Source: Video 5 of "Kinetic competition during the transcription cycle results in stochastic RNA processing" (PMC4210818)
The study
The authors label two parts of the RNA made from a human β-globin reporter gene, integrated in U2-OS osteosarcoma cells, and use live imaging to study when and where its last intron is removed relative to release of the RNA from the gene.

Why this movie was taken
To see single RNAs in the nucleus with better time resolution than widefield imaging. One cell, no splicing drug; the reporter is switched on with doxycycline. Left: intron (red, PP7 loops bound by mCherry coat protein). Centre: exon (green, MS2 loops in the 3′ UTR bound by GFP coat protein). Right: merge. RNA still containing the intron should carry both colours, spliced RNA only green. The paper identifies the bright spot seen in both channels as the transcription site and the large shapes in the nucleus as nucleoli. Confocal laser scanning; the methods give 3.26 s between frames for these movies, so 50 frames is about 160 s. No clock or scale bar is printed.

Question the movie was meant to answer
Where in the nucleus are RNA particles with and without the intron signal found, relative to the transcription site, and how do they behave over time?

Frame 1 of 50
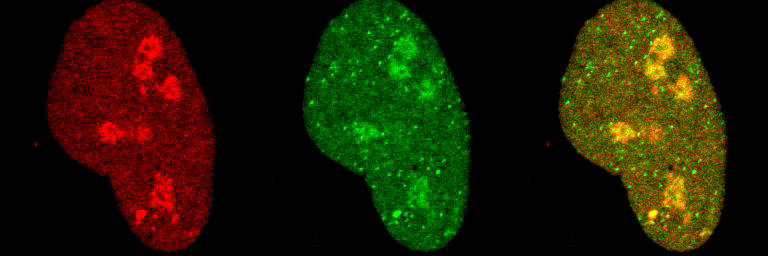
In this human nucleus, RNA polymerase II is transcribing the doxycycline-induced β-globin reporter, making the last intron before the 3′ UTR. Each nascent RNA therefore gains PP7 loops (mCherry coat protein) first and MS2 loops (GFP coat protein) later. The spliceosome removes the intron, cleavage at the 3′ end frees the RNA, and the mRNA diffuses through the nucleoplasm to the pores. The experiment asks whether the intron leaves before or after release: RNA freed unspliced would carry both labels away from the gene.

The gene is active now. Near the edge of the narrower nuclear lobe, one compact spot carries both intron and exon label, as expected of several nascent transcripts, though overlap there cannot show that both labels sit on one molecule. Exon-labelled particles are scattered through the whole nucleoplasm, with a few close to the gene, so RNA has been released for some time. Most lack a clear intron partner, which suggests they are spliced, although a single mCherry-labelled intron could be lost in the noisy background. The nucleoli hold both coat proteins, probably through accumulation unrelated to reporter RNA, so overlap there says little about splicing. Unbound coat protein probably supplies the diffuse nuclear haze.

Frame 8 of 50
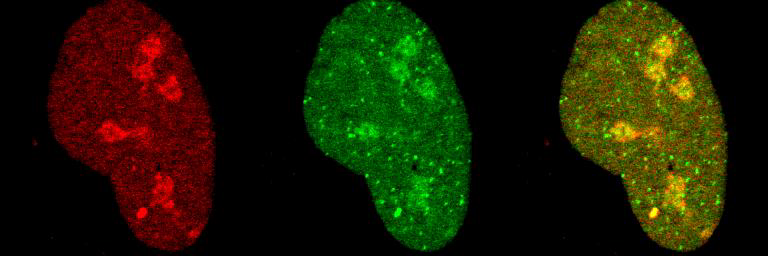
The gene keeps transcribing while most of its released RNA moves away quickly. Over about 23 s the transcription site stays in place in the narrower lobe and holds both intron and exon label in every frame; both are clipped at the top of the display range, so modest changes in nascent RNA would not show. Most exon-labelled particles, by contrast, take up a new pattern from one frame to the next, and those clustered beside the gene at the start have gone by the next frame. This fits diffusion of free mRNPs in all directions, in and out of the thin optical section. At 3.26 s per frame most cannot be followed individually, so I cannot tell which have just left the gene. One exon-only spot is an exception: it stays beside the nucleolus of the narrower lobe, near the constriction, in all eight frames, so RNA may be held there.

Intron-labelled puncta appear around the constriction from frame 3 onward, up to about a fifth of the nucleus's length from the gene. In five of these six frames one coincides with an exon particle, far more often than the roughly 8% expected by chance. These are probably RNAs released with their intron still in place, and a single intron is evidently visible away from the gene. Puncta without exon label could be excised introns, coat-protein aggregates or noise. Most exon particles still lack intron signal, consistent with spliced mRNA.

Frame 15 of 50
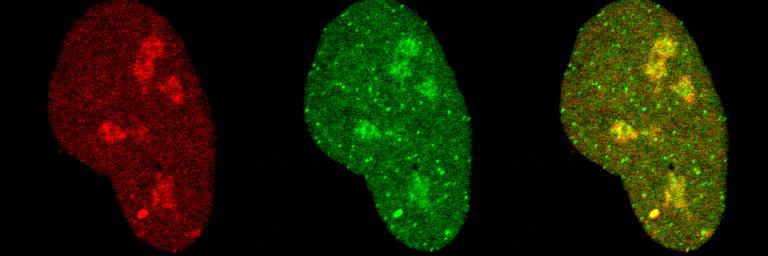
The reporter gene appears to stay active: transcription probably keeps refilling the site with nascent RNA while finished mRNPs disperse. Over another 23 s or so the transcription site keeps its place and both labels. Its signals remain clipped, so the balance between new synthesis, splicing and release cannot be read from its brightness. The nucleoli also hold position, so the reshuffling of exon particles between frames reflects RNA movement rather than drift of the nucleus.

Several exon particles now lie along the nuclear edge, as in some intervening frames. Some may be sampling nuclear pores, but I cannot see export or tell docking from passing by.

Clear intron-labelled puncta are few, but all lie within about a fifth of the nucleus's length of the gene, and most sit on exon label. One two-colour particle stays near the constriction for the first two frames of this interval. Another appears at the nuclear edge on the gene's far side from the constriction and is seen there again 10 and 13 s later. Repeated coincidence makes chance overlap unlikely, so some RNA probably leaves the gene before its intron is removed. Farther away, exon particles lack detectable intron, as expected if splicing is finished before RNA spreads through the nucleus.

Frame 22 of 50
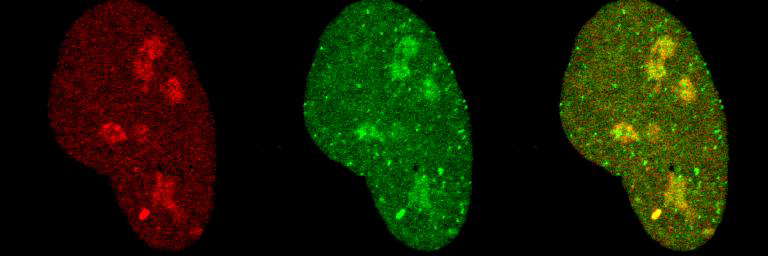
The gene keeps feeding RNA into the nucleoplasm. The transcription site holds its place beside the nucleolus of the narrower lobe, with intron and exon label together throughout, though clipping hides any modest change in output. Exon-labelled mRNPs now look sparser inside the broad lobe, but their numbers there vary between frames, so this is probably sampling of a thin section rather than depletion.

Not all RNA moves freely. The exon-labelled spot near the constriction, beside that nucleolus, is present in every frame of this interval, as it has been from the start. It is no brighter than other exon particles and lacks clear intron label, so one spliced mRNP may be lingering there, perhaps slowed by dense chromatin, or different molecules may be using the same place in turn.

Two-colour particles appear on either side of the gene. One returns to the nuclear edge on the gene's far side from the constriction and stays for about four frames, brightest in both labels midway; another lies toward the edge on the other side in the next-to-last frame. Coincidence held over successive frames is hard to explain by chance and supports release of RNA still carrying its intron. An mCherry speck just outside the broad lobe earlier in this interval shows that not every such punctum need be a nuclear intron.

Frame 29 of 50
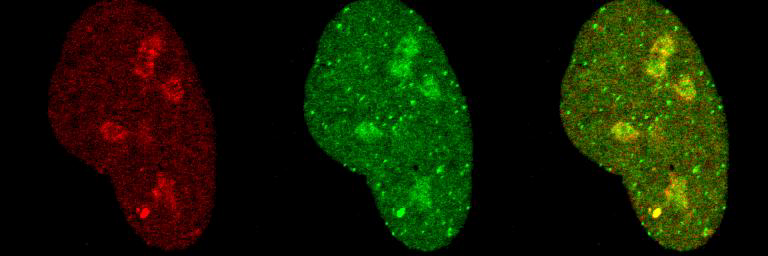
The gene is still producing RNA, and the nucleoplasmic mRNP pool has not run down. Exon-labelled particles inside the broad lobe fluctuate from frame to frame, down to a few at one point, and now include a loose group between the nucleoli; such rapid swings support sampling by a thin section rather than depletion. The transcription site keeps both labels. It is elongated early in this interval, its long axis about twice the short one in exon label, and rounder by the end, perhaps as nascent RNAs and chromatin rearrange or as RNAs overlap the site.

In the current frame a small speck carrying both labels sits just beside the site, toward the nuclear edge. It could be an unspliced RNA leaving or an outlying part of the site itself. Strong intron puncta are scarcer in this interval but still lie mostly between the gene and the constriction. One is intron-only, as an excised intron or an aggregate would be; another, at the nuclear edge one frame before the current one, also carries exon label. Release of some intron-containing RNA therefore remains likely, with excised introns probably also present.

The exon spot near the constriction is present in every frame, strengthening the case for local retention, although molecules could still be exchanging there.

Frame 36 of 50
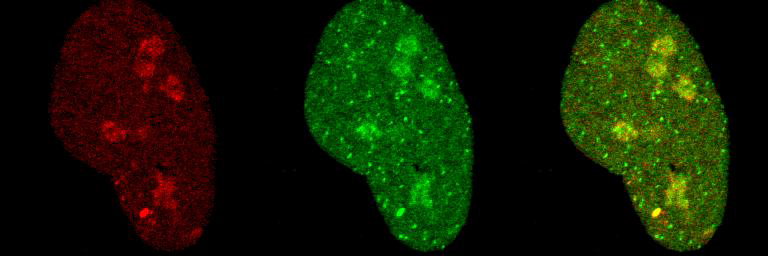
RNA that still carries its intron now lingers close to the gene. From frame 30 onward a particle with both intron and exon label lies in the peripheral nucleoplasm between the transcription site and the constriction, roughly a tenth of the nucleus's length from the gene. It is detectable in both labels in all seven frames, about 20 s, and shifts by no more than about 1% of the nucleus's length between frames. Chance overlap, about 8% per frame, cannot explain this. The simplest reading is an RNA released from the gene unspliced and then confined near the nuclear edge, though several molecules visiting one spot in turn would look alike. Its exon label is close to that of ordinary exon particles, as expected of one or a few RNAs.

A second intron punctum accompanies it closer to the constriction for part of the interval, with exon label in some frames. In other mammalian cells, part of splicing occurs after transcription, while RNA moves slowly in a zone hugging the gene (PMC10997330); this particle lies farther out than that zone but fits splicing after release.

Exon particles still spread through both lobes and mostly lack intron signal, with loose groups forming briefly, such as one beside the upper nucleoli now. These are probably chance encounters or shared interchromatin channels. The transcription site keeps both labels.

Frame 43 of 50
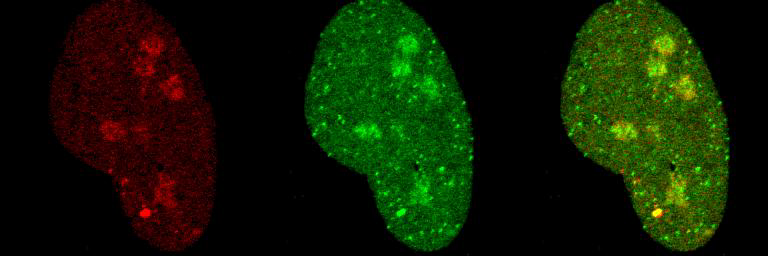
The gene keeps transcribing, and the two-colour particle in the peripheral strip between the transcription site and the constriction stays for five more frames. Counted from its first appearance, intron and exon label remained together there for 12 successive frames, about 36 s, with only small steps. A second two-colour particle joins it at the edge early in the interval. The first is lost in the frame before the current one: it may have left the thin section, moved away, bleached or been spliced, and the movie cannot say which.

The current frame shows a mixed set along the edge. One punctum close to the constriction is intron-only, more like an excised intron or coat-protein aggregate, while another within the strip has exon label with it. Repeated two-colour particles close to the gene strengthen the case that some RNA is released before its last intron is removed and is slow to leave the neighbourhood.

Exon-labelled mRNPs occupy both lobes, with many near the nuclear edge, where some may be sampling pores. Their number inside the broad lobe varies between frames and is about average now, so nothing suggests a wave of export. The transcription site keeps both labels; its clipped brightness cannot report whether output changes.

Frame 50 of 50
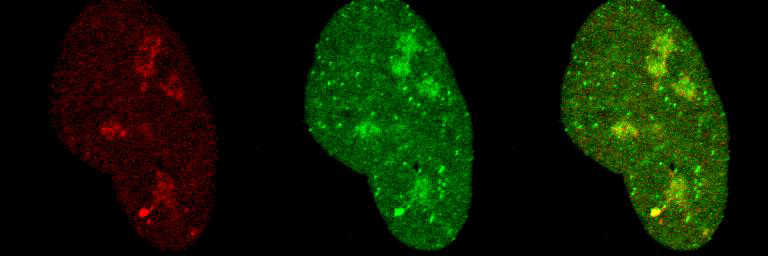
The gene is probably still firing as the movie ends. The transcription site has held both labels and its place for about 160 s. Its intron label has not visibly faded although mCherry elsewhere in the nucleus has lost about half its signal, probably by bleaching, so nascent introns have not run out; clipping hides the exact balance between synthesis, splicing and release.

In one frame during this interval, exon-labelled particles line up between the gene and the neighbouring nucleolus, then are gone 3 s later. They could be newly released mRNPs caught leaving, or a passing cluster.

The exon spot beside that nucleolus, on the side away from the gene, reappears in nearly every frame, now with a row of others along the nucleolar border. Local retention or a confined interchromatin channel looks likelier than chance.

The peripheral strip still holds intron puncta in several frames, with exon label on most, but looks empty now. Other two-colour particles appear close beside the gene, while a small punctum just inward of it now lacks a clear exon partner and may be an excised intron. Intron signal far from the gene stays rare and exon-only particles dominate there. This fits release of some RNA unspliced, with splicing finished near the gene before most RNA spreads through the nucleus.

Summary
RNA polymerase II transcribes the induced β-globin reporter, and each nascent RNA displays intron loops first and exon loops later. Splicing removes the intron, 3′-end cleavage frees the RNA, and the mRNP moves through the nucleoplasm. From 0 to about 160 s, the transcription site kept its place near the edge of the narrower lobe with both labels. Continued synthesis is the simplest explanation, but long-lived nascent transcripts could also keep the site bright, and both labels are clipped in every frame, so its output cannot be measured. Most exon-labelled mRNPs rearranged within 3.26 s, as expected of mobile RNA. Particles carrying both labels recurred close to the gene throughout; one stayed in the peripheral strip between gene and constriction for 12 successive frames (30–41, about 36 s). The mCherry label fell by about half in nucleoli and nucleoplasm, probably by bleaching, yet intron puncta near the gene did not become fewer, although a fading background also makes them easier to see.

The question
The movie answers where, and partly answers when. Intron and exon signals coincide persistently at the transcription site. Within about a fifth of the nucleus's length around it, roughly 14% of exon detections carry clear intron signal, against under 1% farther away. About 70% of the strong intron puncta near the gene carry exon label, where about 8% would by chance; examples are frames 5, 12–13, 17–18 and 30–41. Some RNA therefore very probably leaves the gene with its last intron and is spliced, or its intron is lost from view, before it spreads. The spliceostatin-treated cell of the same study, where most exon particles carry intron across the whole nucleus, shows that the labels can report unspliced RNA. The movie does not show a particle leaving the gene or losing its intron, so it cannot give the fraction spliced after release. Intron-only puncta could be excised introns or aggregates, and dim introns could be missed.

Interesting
1. One exon-only spot stays beside the nucleolus of the narrower lobe, near the constriction, in 49 of 50 frames; a row of others forms there in frame 50, and a second spot recurs in the broad lobe in 22 frames. mRNPs may be retained or channelled there. High confidence in persistence, low in mechanism. Faster single-particle tracking with a chromatin label would separate a lingering RNA from exchange.

2. Intron-containing RNA is slow to leave the gene's neighbourhood and favours the nearby nuclear edge. In other mammalian cells, RNA moves slowly within a few tenths of a micrometre of the gene while splicing continues (PMC10997330), but the particles here lie farther out. High confidence that both labels stay together, low on whether one molecule is confined. Faster tracking in both labels, from the gene outward, would test it.

3. Exon particles are about 1.7 times denser along the nuclear edge than inside, yet none are clear in the surrounding cytoplasm. The cytoplasm is displayed as black, so absence says little; cytoplasmic exon-labelled RNAs are visible in another movie of the study taken at higher laser power. Moderate confidence in enrichment, low that it reflects pores. Volume imaging with a nuclear pore label would test it.

